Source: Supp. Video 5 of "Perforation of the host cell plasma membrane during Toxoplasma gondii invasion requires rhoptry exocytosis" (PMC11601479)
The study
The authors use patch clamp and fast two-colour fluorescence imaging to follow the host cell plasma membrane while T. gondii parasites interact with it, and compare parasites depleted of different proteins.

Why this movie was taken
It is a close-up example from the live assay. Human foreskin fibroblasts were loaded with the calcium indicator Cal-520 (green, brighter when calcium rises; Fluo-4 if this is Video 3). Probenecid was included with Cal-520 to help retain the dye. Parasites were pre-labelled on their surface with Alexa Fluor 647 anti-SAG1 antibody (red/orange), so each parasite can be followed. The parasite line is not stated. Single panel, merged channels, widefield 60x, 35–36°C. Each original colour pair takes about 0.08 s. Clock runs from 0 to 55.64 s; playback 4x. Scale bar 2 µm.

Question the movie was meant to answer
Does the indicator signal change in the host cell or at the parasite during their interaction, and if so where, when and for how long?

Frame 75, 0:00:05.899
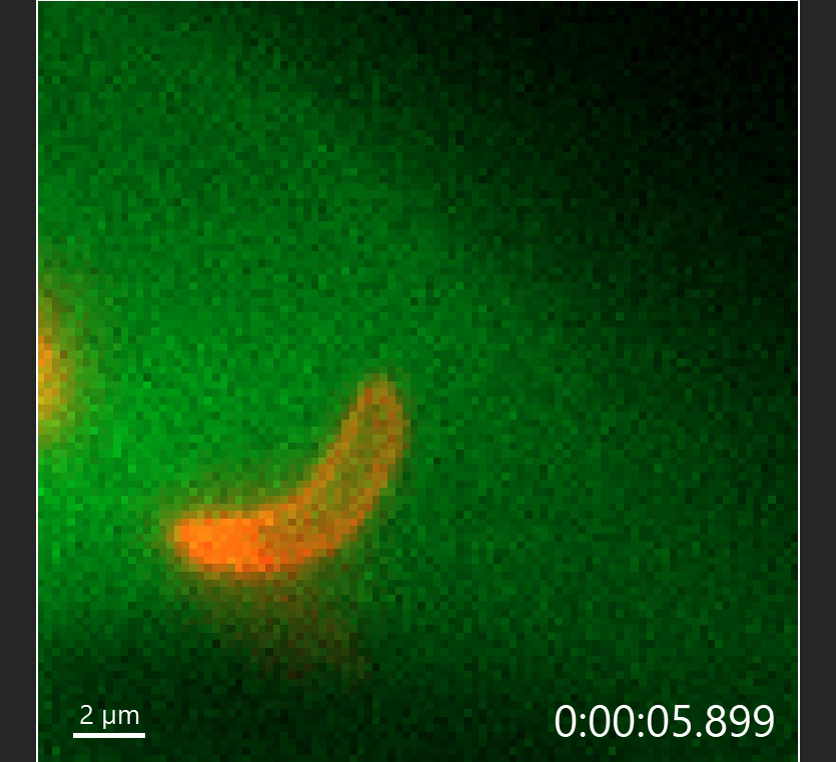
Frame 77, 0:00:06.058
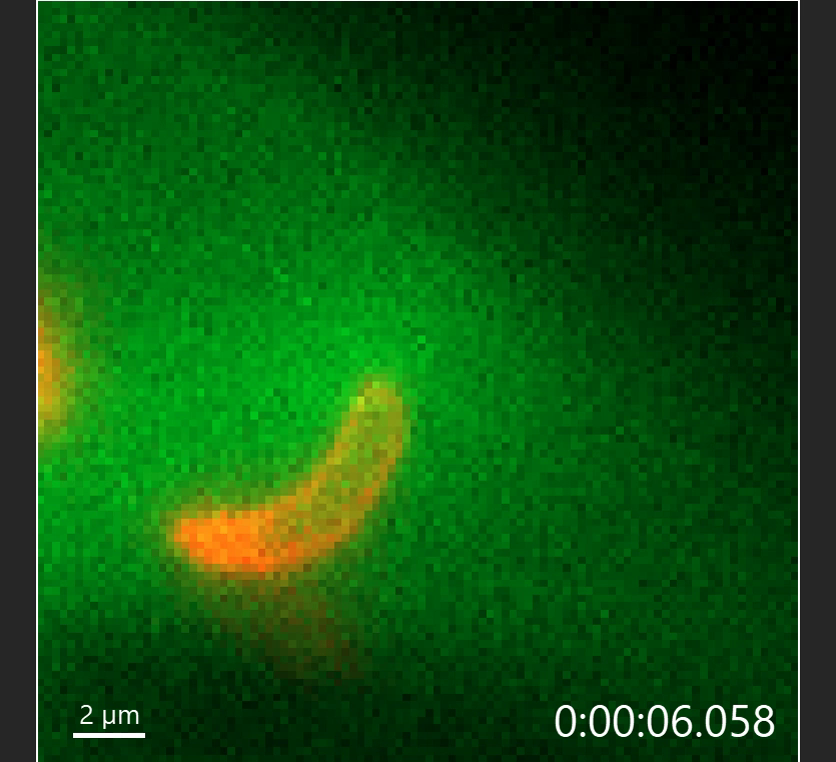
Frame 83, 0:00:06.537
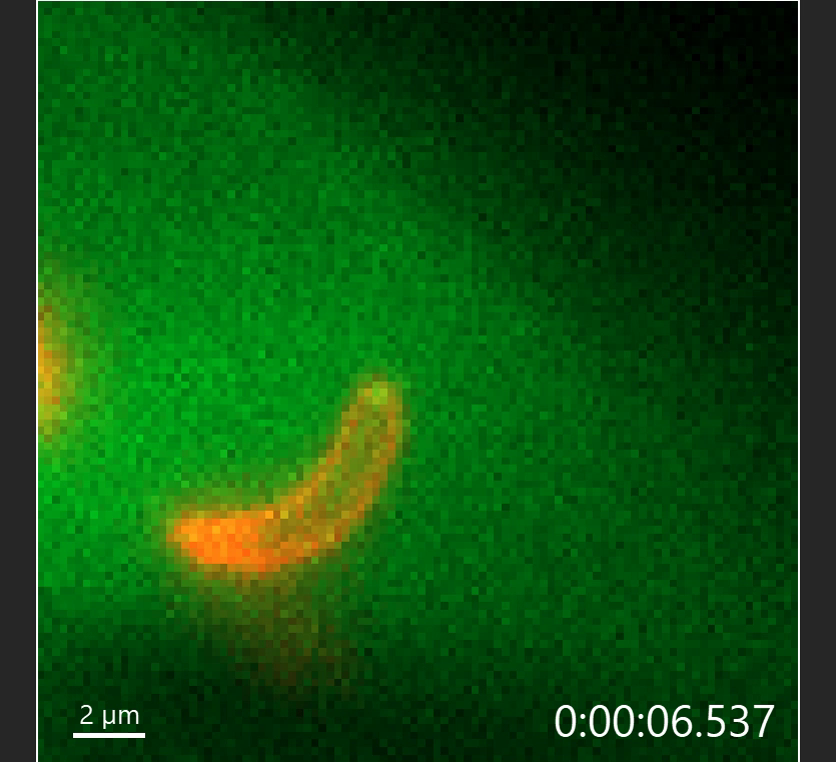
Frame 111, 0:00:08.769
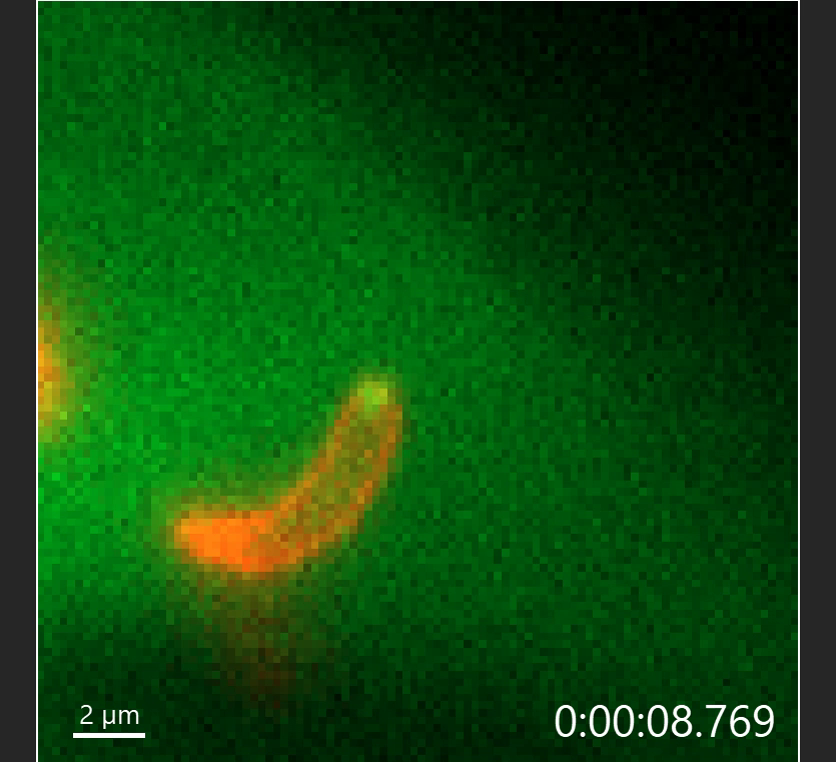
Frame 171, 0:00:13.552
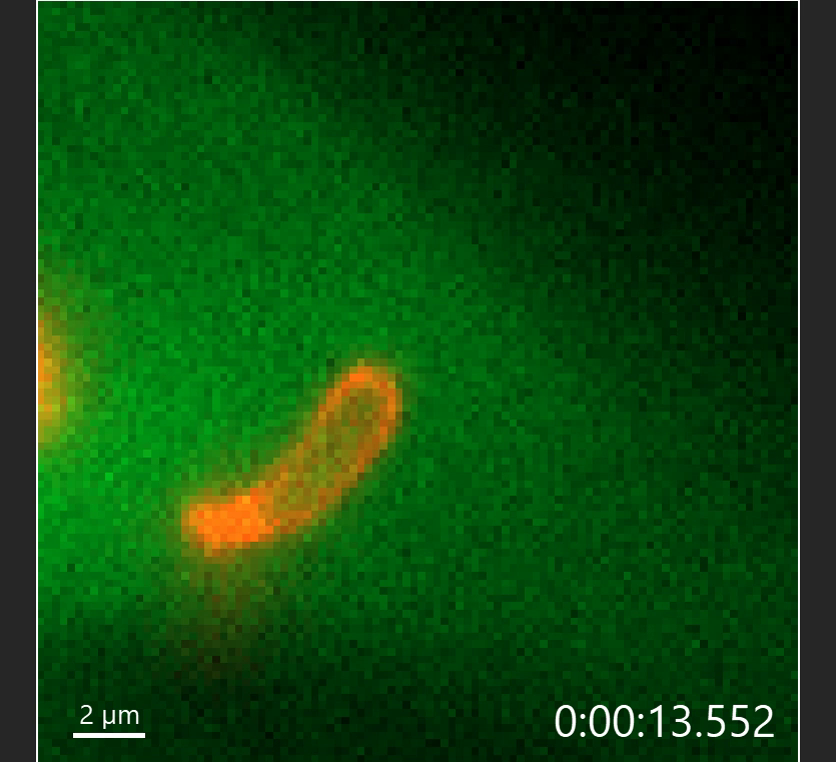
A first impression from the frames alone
The apical Cal-520 spot grows while host calcium falls and outlasts the host transient by seconds. Seen: after the single host flash, a compact spot emerges within the tip outline. It is bright at frames 100 and 120, when the host is almost back to baseline, and faint by frame 140. No halo forms in the host around it. Established: a leak still passing appreciable calcium should produce a gradient of calcium and bound dye, as the first flash did. Inference: the spot is probably a confined pool, such as host dye that crossed the breach into an apical parasite compartment, a nascent vacuole or rhoptry-derived membrane pocket, or host cytosol trapped at the contact. Dye moving from host to parasite would mean that the breach carries material both ways, not just calcium inward. The assay background does not explain the spot.

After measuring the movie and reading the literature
Bright apical dot is the paper's own result
Just as an invading Toxoplasma parasite briefly pierces its host cell, a tiny dot of calcium dye lights up at the parasite's front tip and lasts for seconds, which the authors already report and interpret as host dye entering the parasite.

First, what cannot be settled: whether host dye enters the parasite. That needs a calcium-insensitive dye, a parasite sensor and membrane markers, none of which is here.

What is seen is solid. As the parasite perforates the host cell, green around its tip jumps from 112 to 164 between 5.90 and 6.06 s and decays within about a second. A compact dot in the tip then grows from 17 at frame 79 to 87 at frame 101 and 91 at frame 115, against a baseline SD of 2.4, and is nearly gone by frame 171. SAG1 is flat during the rise. The dot is about 0.75 um wide. The surrounding host is only 2-4 counts above pre-flash, where the same measure found 52-56 during the flash.

The dot also grows while host signal falls in 3 of 3 other invasion movies, so in 4 of 4 in all. These are chosen examples. Three results limit the claim. Onset is not separable from the flash, which is itself brightest at the tip. The near-absence of a halo is clean only in this movie; in media-3 and media-6 host signal was still raised at dot peak. And the one NdP1-depleted, non-invading parasite, though lacking a bright dot, shows a weak anterior rise from 11 to 24-36, against peaks of 54-139 in invaders. Part of that may be the parasite body over darker surroundings, but this movie is not a clean negative.

The best explanation remains host indicator entering an apical compartment, probably rhoptry or apical vesicle. The dot's position, its confinement here, and its travel past the moving junction in the authors' Fluo-4 example support it. In this movie no such travel is visible: the dot fades while SAG1 at the tip increases, with some defocus. Parasite calcium meeting trapped host cytosol is the main rival, and an indicator-loaded parasite apex cannot be dismissed.

None of this is new. The video is titled for the dot, Supp. Fig. 8 shows the Fluo-4 case, and the discussion proposes bidirectional transfer into a parasite compartment, likely the rhoptries. The journal version adds kymographs, one with a transient at 5.98 s that fits this movie, and states that the dot develops after it. Weiss et al. saw the same kind of signal in 112 of 248 Plasmodium invasions, with the same explanation offered. Left over are per-frame numbers from four movies, with delays to peak from about 0.3 to 5 s: a minor addition.

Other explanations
(1) Parasite or rhoptry calcium lighting dye in a pocket of host cytosol at the contact: about 19%. For: needs no dye transfer; raised by Weiss et al. Against: within the tip outline; passes the junction in 1 movie. (2) Parasite that itself carries some indicator, with its own calcium rising: about 8%. For: bodies are faintly green and the NdP1 parasite has a granule before its transient and an anterior fleck after. Against: strictly apical and timed to perforation. (3) Continuing narrow calcium leak into host: about 4%. Against: small halo in this movie; but residual host signal in media-3 and media-6 means it is not excluded there. (4) Bleed-through or display artefact: about 1%; SAG1 is flat during the rise.

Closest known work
PMC11601479 (opened; source): same dot, same video, same explanation. PMC12549874 (opened, text; journal version): adds kymographs and states that the dot develops after the transient and that dye diffuses opposite to calcium, so even the timing is in print. PMC4344246, Weiss 2015 (opened): punctate apical Fluo-4 in 112 of 248 Plasmodium invasions, mean 11.3 s, same explanation offered; differs in parasite and host cell. Left as new: only numerical per-frame traces and width.

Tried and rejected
Rejected as sole cause: bleed-through, saturation, repeated frames, pure defocus. My own errors: wrong scale bar in a check (109 px; correct 72 px); Gaussian fits after frame 150 unreliable; a check fixed-position traces are misleading for moving tips (media-5) and its automatic peaks in media-4 (body granule) and late media-5 (SAG1 cap) are not dots; a check 'host peak' for media-5 (14.9 s) is window drift, the transient is at 7.2-7.4 s. Withdrawn from my first version: that the dot starts 'always after' the host transient (onset unresolved) and that the NdP1 parasite's fleck is merely late and faint (a check shows a sustained weak rise).

